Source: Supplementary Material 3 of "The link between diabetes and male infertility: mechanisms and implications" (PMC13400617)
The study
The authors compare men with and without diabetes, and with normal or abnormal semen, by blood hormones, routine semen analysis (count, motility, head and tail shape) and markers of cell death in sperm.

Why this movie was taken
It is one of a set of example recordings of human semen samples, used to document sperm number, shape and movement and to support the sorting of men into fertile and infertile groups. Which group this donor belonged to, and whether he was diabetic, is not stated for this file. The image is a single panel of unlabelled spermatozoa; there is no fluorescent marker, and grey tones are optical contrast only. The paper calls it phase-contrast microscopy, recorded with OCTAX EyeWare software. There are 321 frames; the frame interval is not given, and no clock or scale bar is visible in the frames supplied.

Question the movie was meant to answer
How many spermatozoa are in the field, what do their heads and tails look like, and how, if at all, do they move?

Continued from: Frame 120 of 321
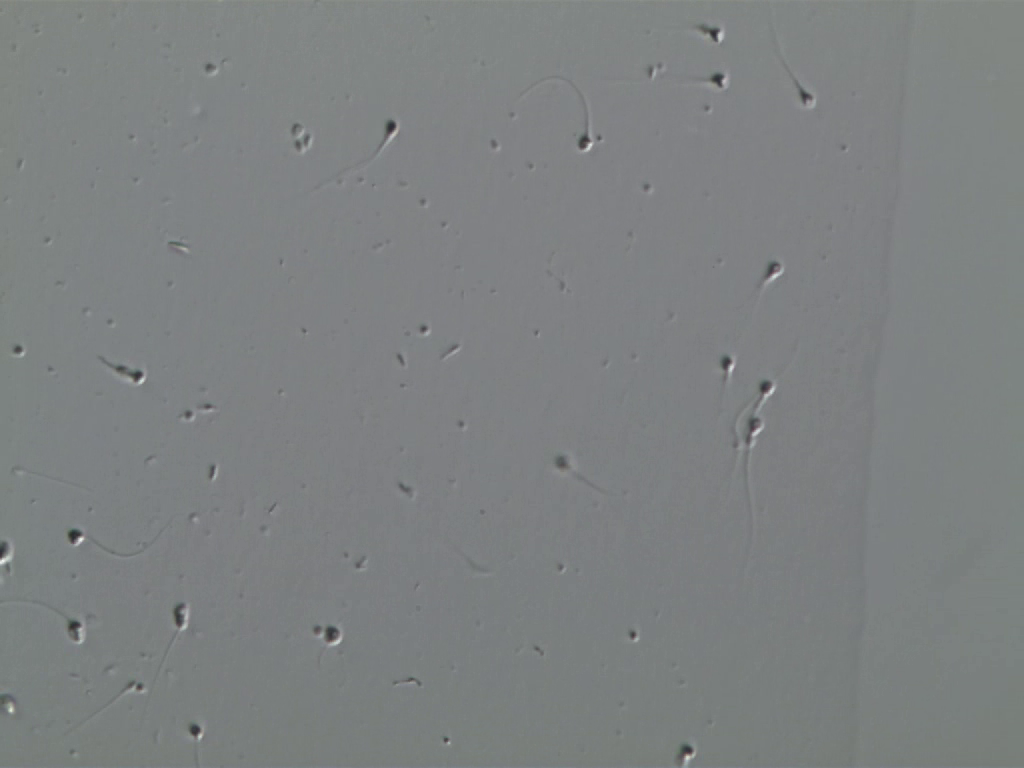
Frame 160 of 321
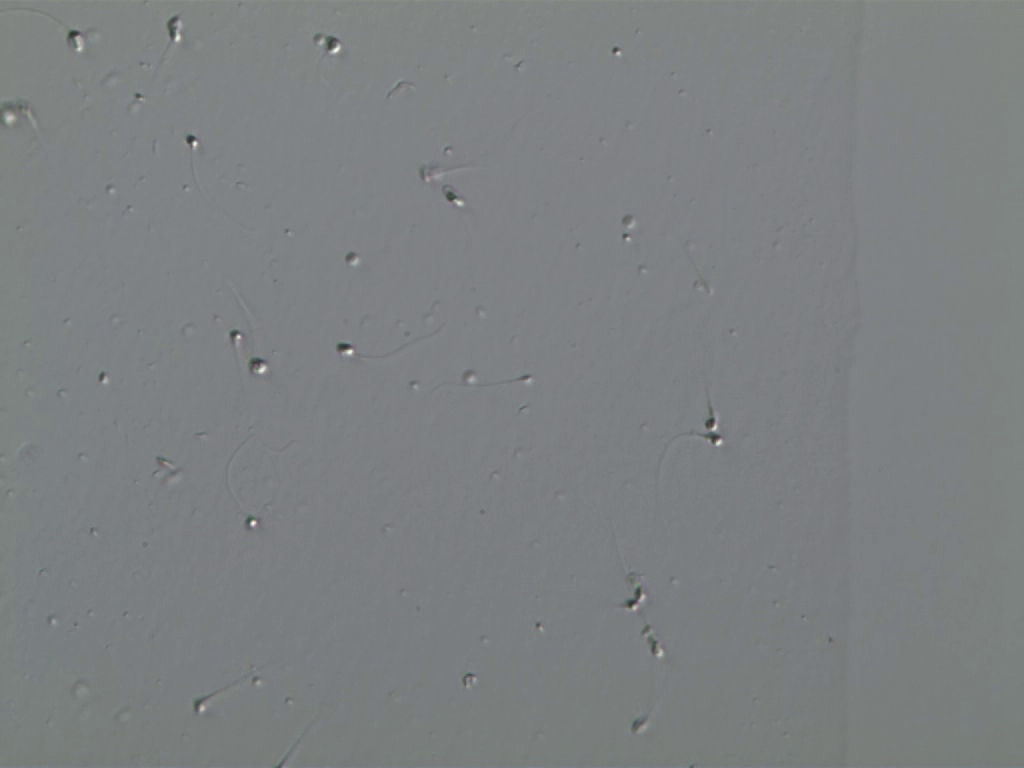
About three-quarters of the tailed sperm at the crowded stop, roughly fourteen of nineteen, do not advance, although a handful of neighbours swim well, so the difference lies in the cells rather than the fluid. The deep arch I noted keeps the same shape, so it is probably a fixed bend rather than a steering beat. The short, thick cell and the three sperm near the drop edge also stay put. One sperm threads past the immotile cells on a smooth curve, another leaves at the top, and the formerly blurred swimmer travels inward with its tail trailing, confirming its motility. Near the edge, one cell swings its tail but hardly advances.

The stage then shifts along the edge, bringing some of the same immotile cells to the top. A swimmer probably followed across the shift passes a small tailless body. Another slips past a stationary, round-headed sperm, and two head downward at lower left. Two sperm remain head to head near the edge. Others cluster below, where one arrives from the inner side while another swims away. Agglutination or shared debris could hold those that stay, but chance contact remains possible.

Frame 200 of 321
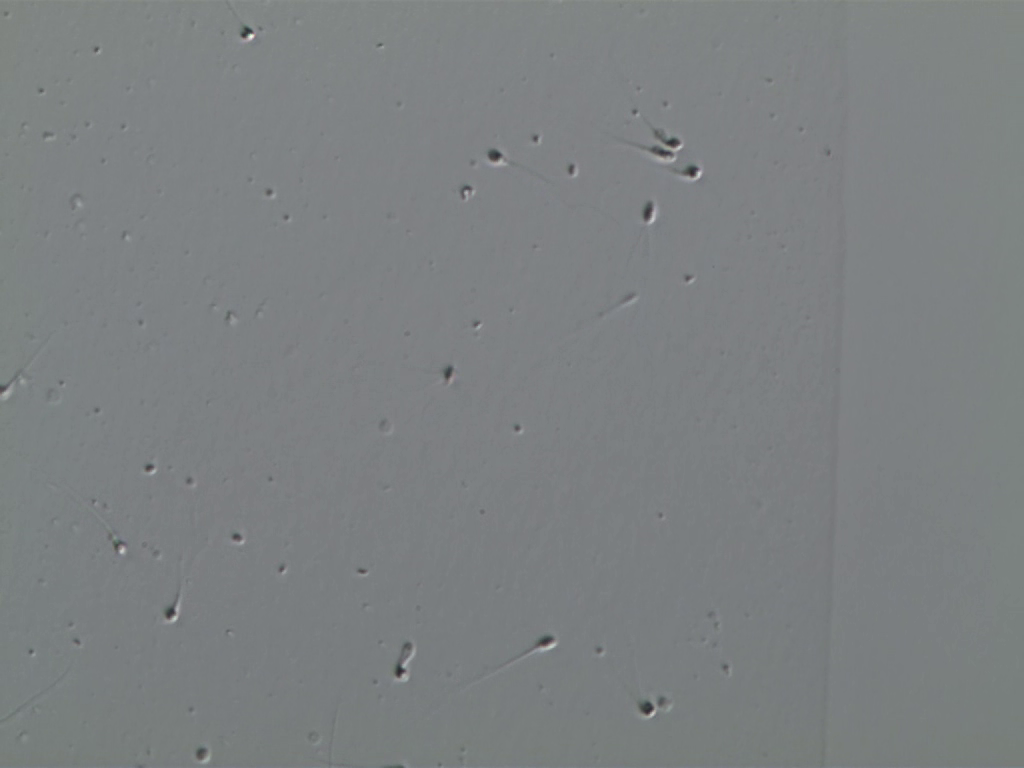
At this stretch most of the tailed sperm are swimming, a higher share than at the crowded stop, so motility varies between sites as much as number does. Before the stage moved, the head-to-head pair near the drop edge stayed together, and the curved-tail cell beside a slow swimmer kept its shape, so it is probably immotile.

The cluster below the pair tightens: the newly arrived sperm leaves the upper head, swims on to the lower one and stops against it, while the upper cell edges closer. Followed across the shift, it persists as three sperm that reshape their tails yet hardly advance. That now favours adhesion over chance contact, though whether antibodies, mucus or debris bind them cannot be seen.

Around nine other sperm progress. The fastest is blurred, so it probably swims at a different depth, and it covers about twice the distance of the cell climbing toward the cluster. One descending sperm almost stops beside a small round body that stays put, probably obstructed or stuck. A short, thick cell, perhaps with a folded tail or retained cytoplasm, never moves.

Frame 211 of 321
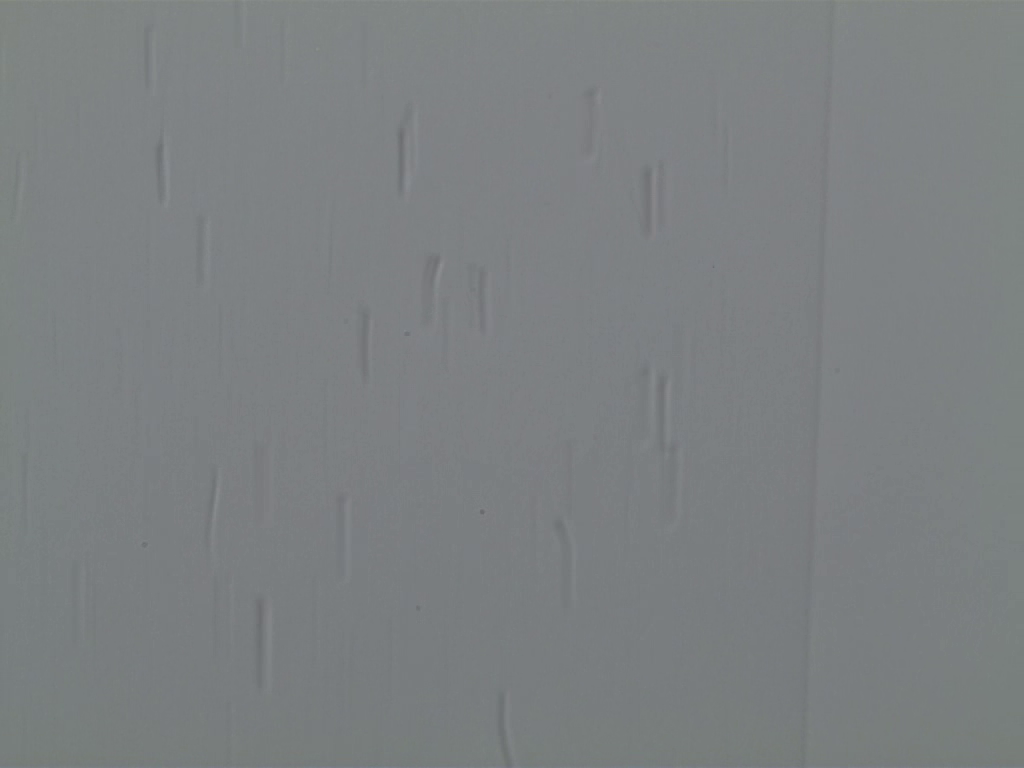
Before the stage moves, the sperm near the cluster show how the beat also turns the cell. The steady swimmer in the middle of the field alternates between a narrow, dark head and a broad, pale one as it advances. A flattened human sperm head rolling about its long axis would look this way, and human sperm are known to rotate as they swim (PMC10729817), though small focus shifts could add to it.

The sperm climbing toward the cluster reaches it and bears aside along its flank, still moving, so it has not stuck. That weakens any idea that this cluster captures every passing cell. The faint, deeper swimmer runs into a small round body that had lain still, nudges it along by about a body width, and turns past it with its tail curving, so the body deflects the sperm without stopping it. Three others creep forward at less than half the steady swimmer's speed, while the short, thick cell and the one beside the small body stay put.

The whole population is then carried along the drop edge and smears, so motility and shape at the incoming site cannot be judged.

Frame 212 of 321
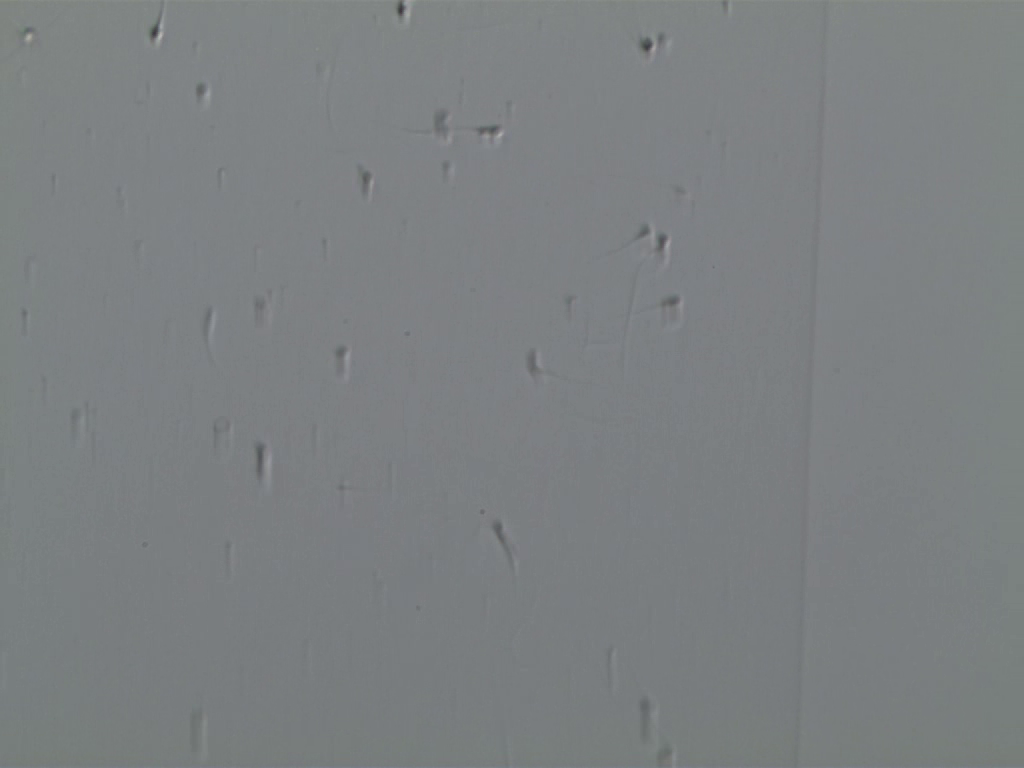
The sperm are still carried along the drop edge, but the stage is slowing. Most cells and debris move together while their streaks shorten into heads, so this shared shift is passive. One cell breaks ranks: the body whose streak was bent now lies to one side of where the shared shift would put it, with its head leading away from the edge and its flagellum trailing toward the edge. Its own propulsion probably added sideways travel, so dynein-driven beating continues during stage moves. That supports my earlier guess that a wavy streak can mark a beating or swimming cell. A second sperm may also have shifted slightly toward the edge, but residual smear makes this uncertain.

About half a dozen flagella are now readable, mostly long and thin. Near the edge, two heads lie almost touching with tails diverging and a third sperm lies just below. Adhesion or chance crossing both remain possible until the stage stops. No cells lie beyond the edge.

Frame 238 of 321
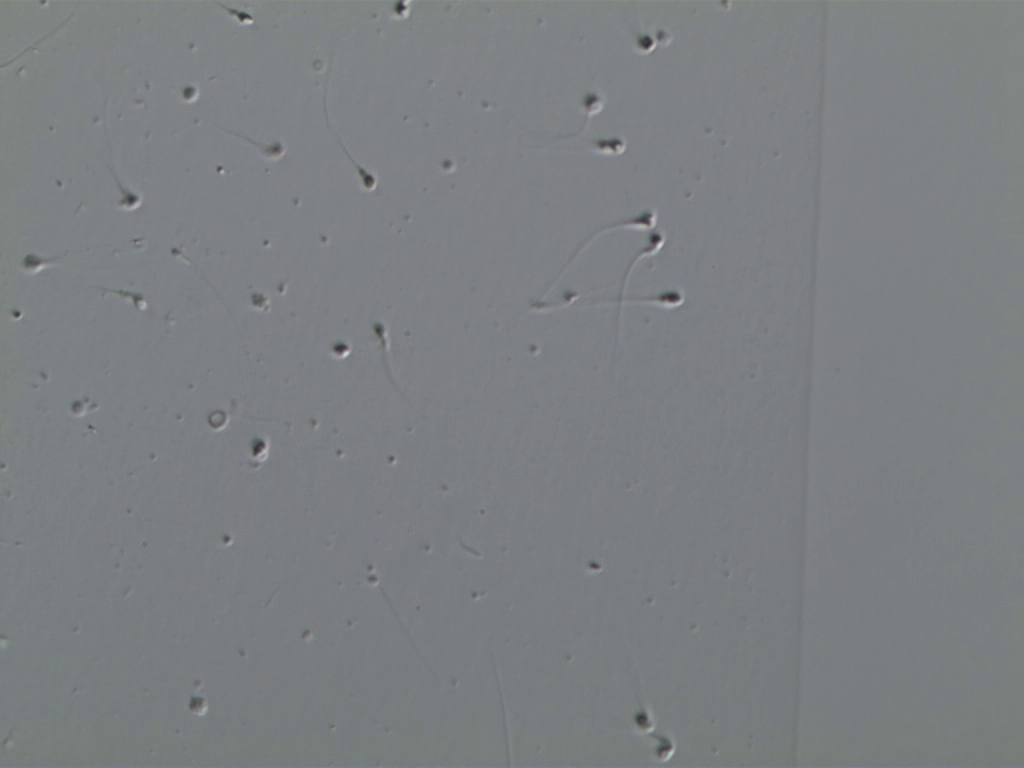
About eleven sperm at this stretch swim while the debris stays put, and eight or nine tailed cells hold position. The fastest runs inward, away from the drop edge, with its flagellum nearly straight behind it, which fits a balanced beat. A sperm lower in the field covers a little under half that distance, its head swinging and its tail curving, so more of its bending probably goes into turning. Near the top, two sperm swim side by side toward the edge, about a quarter as far. Low in the field near the edge, one sperm creeps up to a stationary neighbour.

The two touching heads near the edge stay together. One of these cells repeatedly reshapes its tail without advancing, so its dyneins work but its head is probably held; the other's tail barely changes. That favours adhesion over chance crossing. A third sperm swims down past their heads and onward along a neighbour's tail, so not every contact holds. The long, curved-tailed sperm keeps its shape and place, so it is probably immotile.

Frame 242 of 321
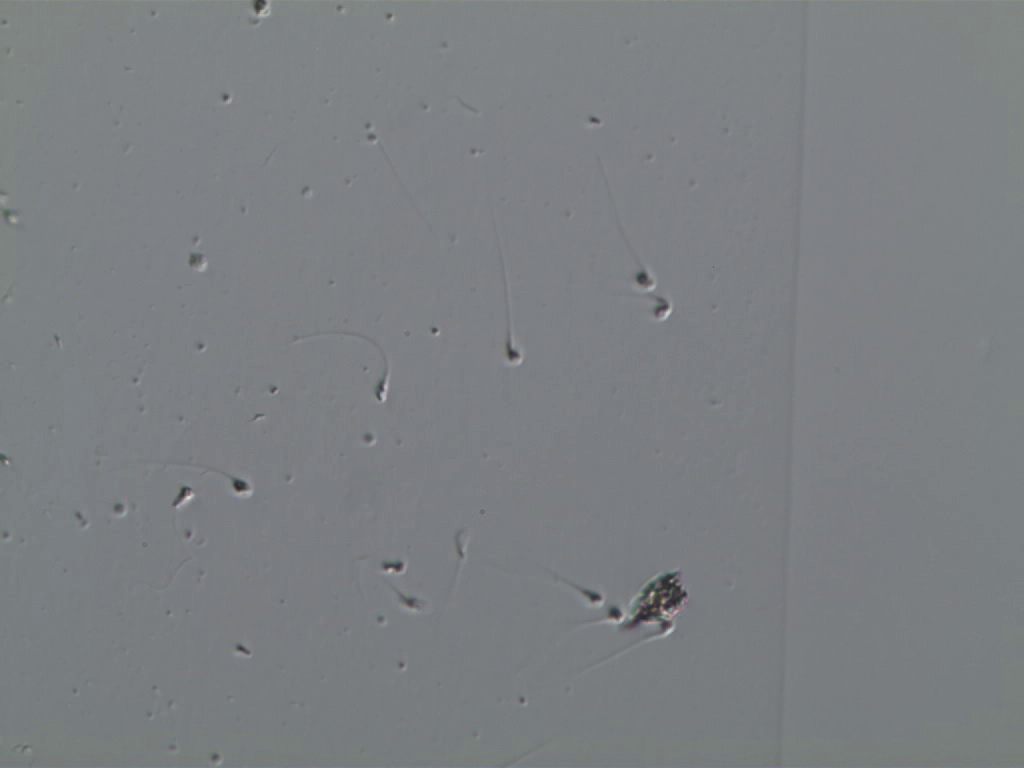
The sperm are carried passively along the drop edge by another stage move, which brings a large granular clump into view with sperm gathered around it. Two heads touch the clump with their flagella pointing away, and a third sperm points its head toward it from just short of contact. This fits cells swimming in and sticking head first, but one sharp frame cannot show whether they beat, or whether the clump is mucus, cell debris or foreign material.

About ten sperm have a readable flagellum. The long, straight-tailed cell kept its tail shape across the shift, though only its tail was in view before, and the two close heads near the edge moved almost exactly with the debris, so they did not advance measurably. That fits immotile or held cells, but the interval is short, and one of the two heads had crept up to the other before the move. A fine thread ending in a tiny body also moved passively; it may be a detached tail or a pinhead sperm. Two other cells have arched tails, which could be beating or fixed bends.

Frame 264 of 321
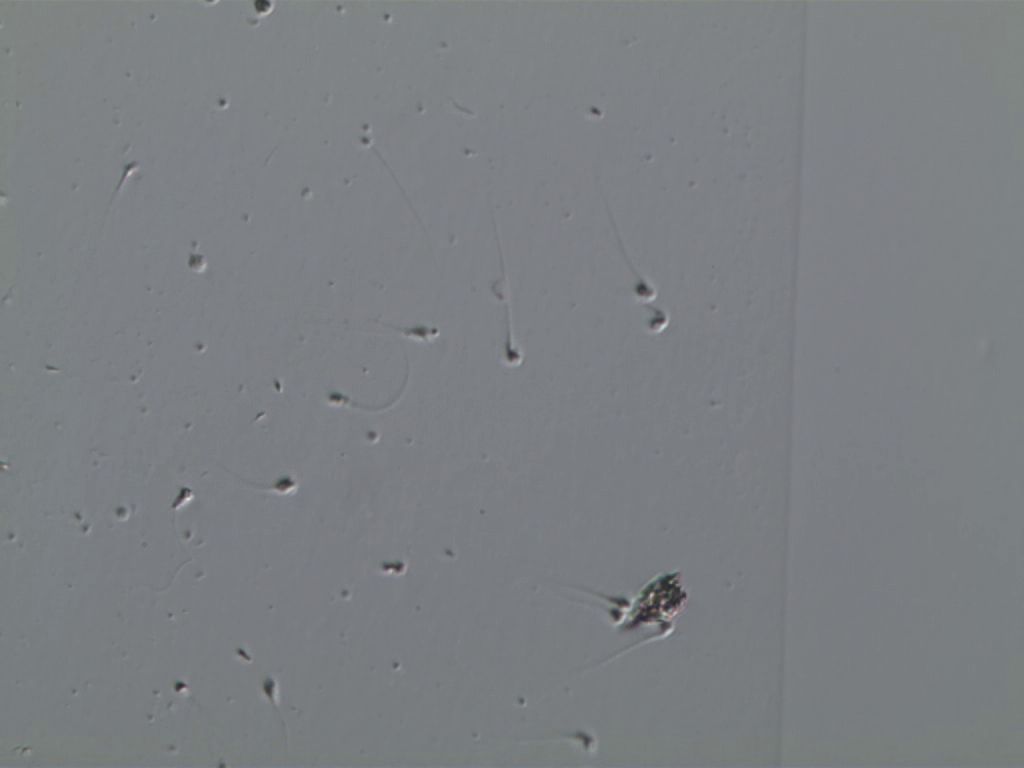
A sperm is trapped by the granular clump here: the cell that had been just short of it swims in head first, stops against it beside the earlier arrival, and stays there while its trailing tail slowly changes shape. Its axoneme probably still bends, but the held head turns that work into no travel. Mucus or cell debris could supply the adhesive surface. The clump itself does not shift.

One arched-tail sperm holds its shape for more than half the interval, then unbends, creeps toward a small round body and swings its head roughly a quarter turn as the arch re-forms. That rules out a permanently fixed bend and fits intermittent beating or release from a weak hold; loosely tethered mouse sperm are known to detach and swim off (PMC4354980).

Others progress freely. The fastest enters from the inner side, passes a round body and ends against a small particle; a blurred one climbs past the long, straight-tailed sperm, which never moves and is probably immotile. The large-headed cell covers about a ninth of the fastest cell's distance.

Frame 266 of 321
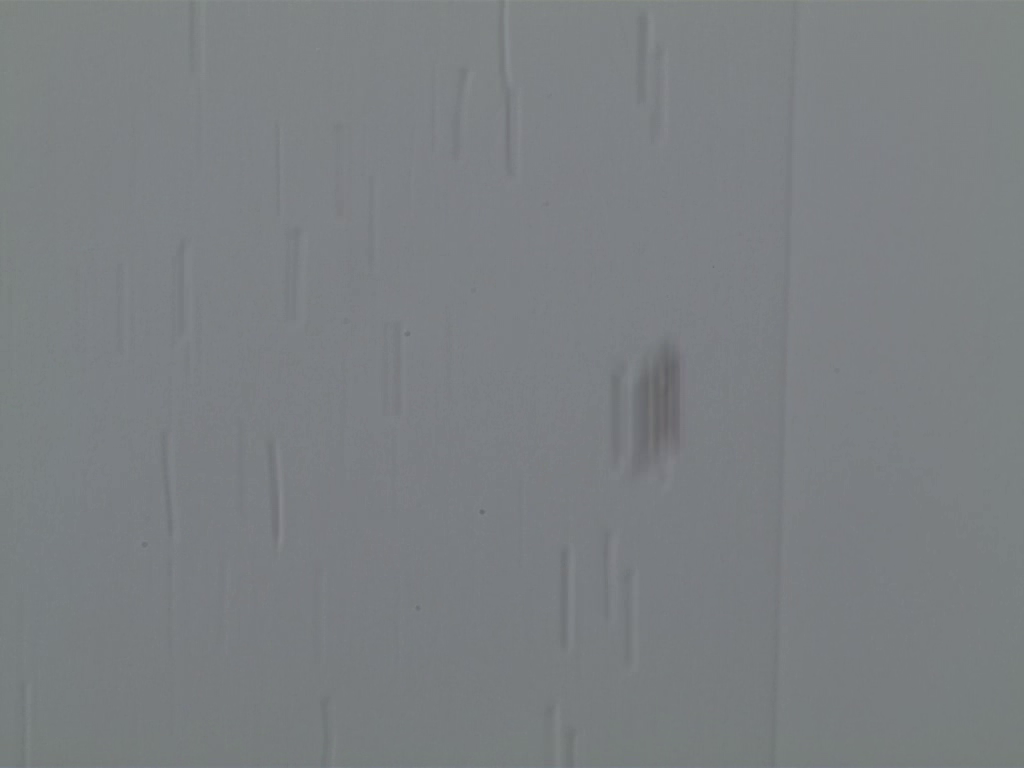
Flagellar propulsion continues while another stage move carries the whole population along the drop edge. The clump, debris and immotile cells shift together and smear, with streaks lengthening as the stage speeds up, but three sperm also shift sideways toward the edge, each in the direction its head pointed. The fastest cell of the last interval travels farthest, and its streak slants as forward swimming adds to the stage travel. Its contact with the small particle therefore did not hold it. A sperm below the clump covers about half that sideways distance, and a curved-tailed cell about a third.

The heads beside the clump keep their places against it, which fits continued adhesion, though two frames are a weak test. The long, straight-tailed sperm and the two close heads near the edge show no clear travel of their own. The arched-tail cell's shift is too small to separate from smear. Tail shapes and newly arriving bodies cannot be judged.

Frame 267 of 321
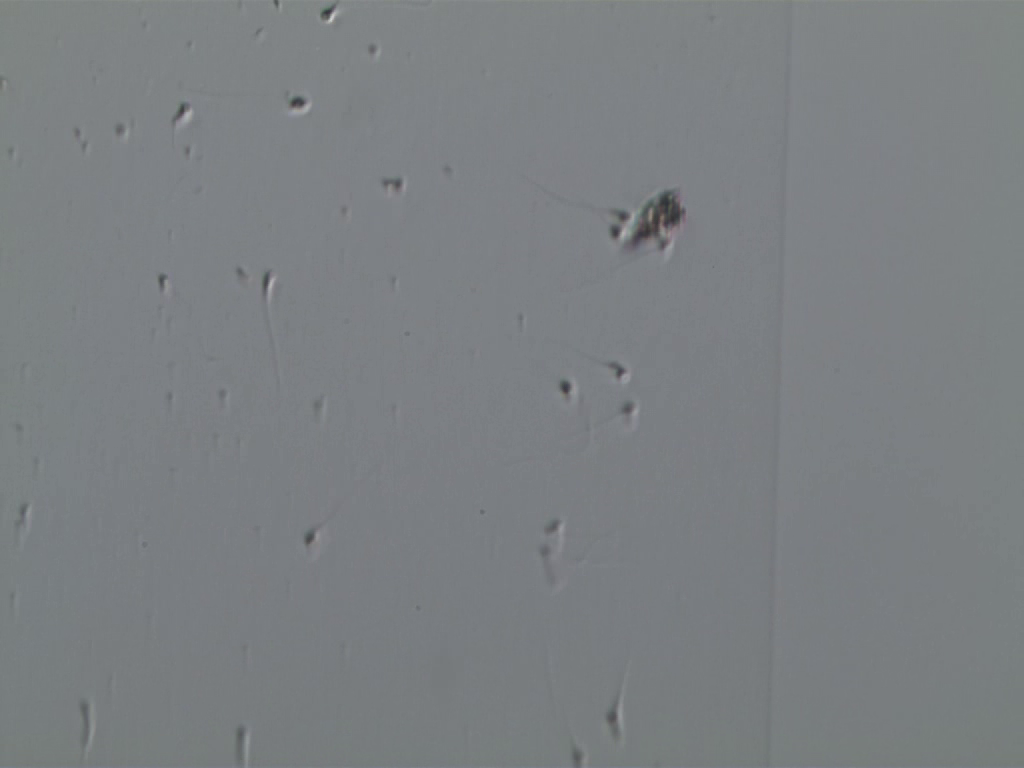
The sperm held at the granular clump stay with it through the stage move, which strengthens the case for adhesion. As the stage slows and smear clears, two heads still sit on the clump's inner side, one with its long tail trailing inward, and a third lies at its lower margin with a tail slanting away. Their beating cannot be judged from this interval.

Most cells share the passive shift along the drop edge. One exception is the sperm below the clump, which ends slightly nearer the edge, head first, so it is probably still swimming. Its head is sharply angled to the tail base, either a bent neck or a moment in the beat. A dark head beside it shows no clear tail, and lower down two bodies overlap, perhaps stuck or crossing. A sperm further inside has a long, straight tail; it differs from the earlier immotile one, now out of view. Elongated bodies low in the field remain smeared.

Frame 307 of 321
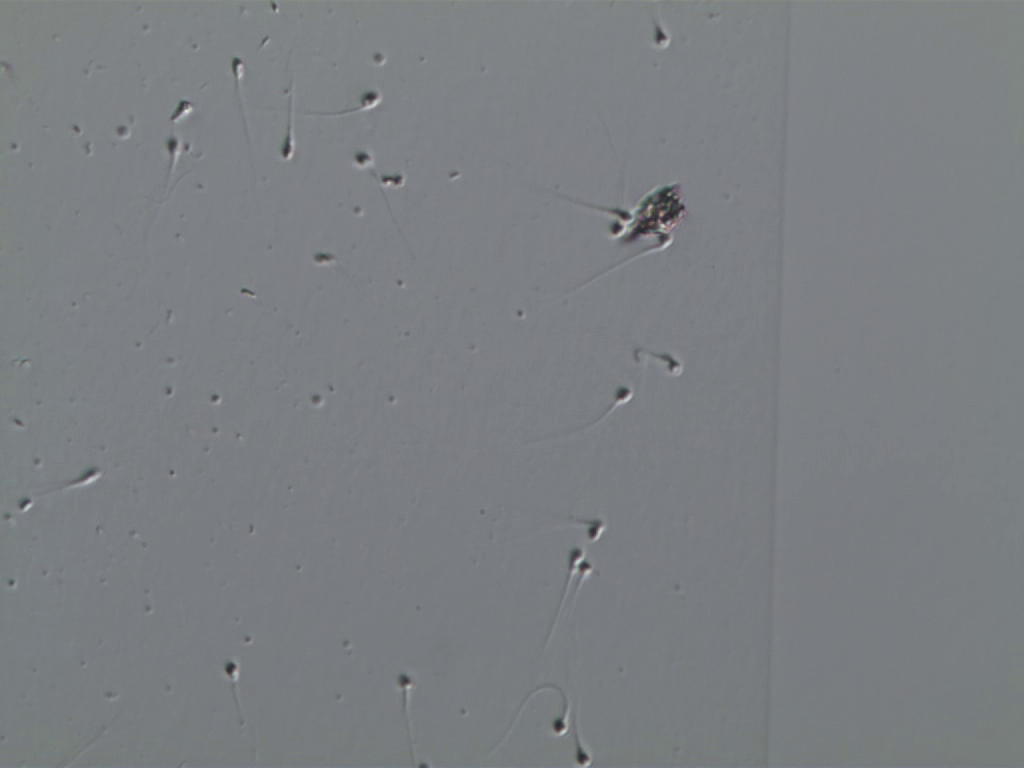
Adhesion holds some beating sperm while others swim freely past them. The granular clump keeps all three attached cells. At least one tail on its inner side swings between positions, so dyneins are probably still working against a held head; the lower cell's tail barely changes.

The sperm below the clump edges forward, then stalls, and its tail ends in an apparent hook, though a faint, deeper swimmer passing there may overlap it. The dark head beside it does show a flagellum and swims inward. The two overlapping bodies were not stuck: they separate, and one swims inward while the other stalls with its tail changing direction.

The fastest cell climbs the inner side nearly straight, while another covers about 40% of that distance. Low in the field, two sperm travel upward together, heads almost touching and tails parallel. They pull out of a bunch of four heads; one of the others follows closely at first, then drops back and stops with its tail arched, and the last stays put. Head-to-head adhesion or chance pairing could explain the pair; either way, being close together does not stop them.

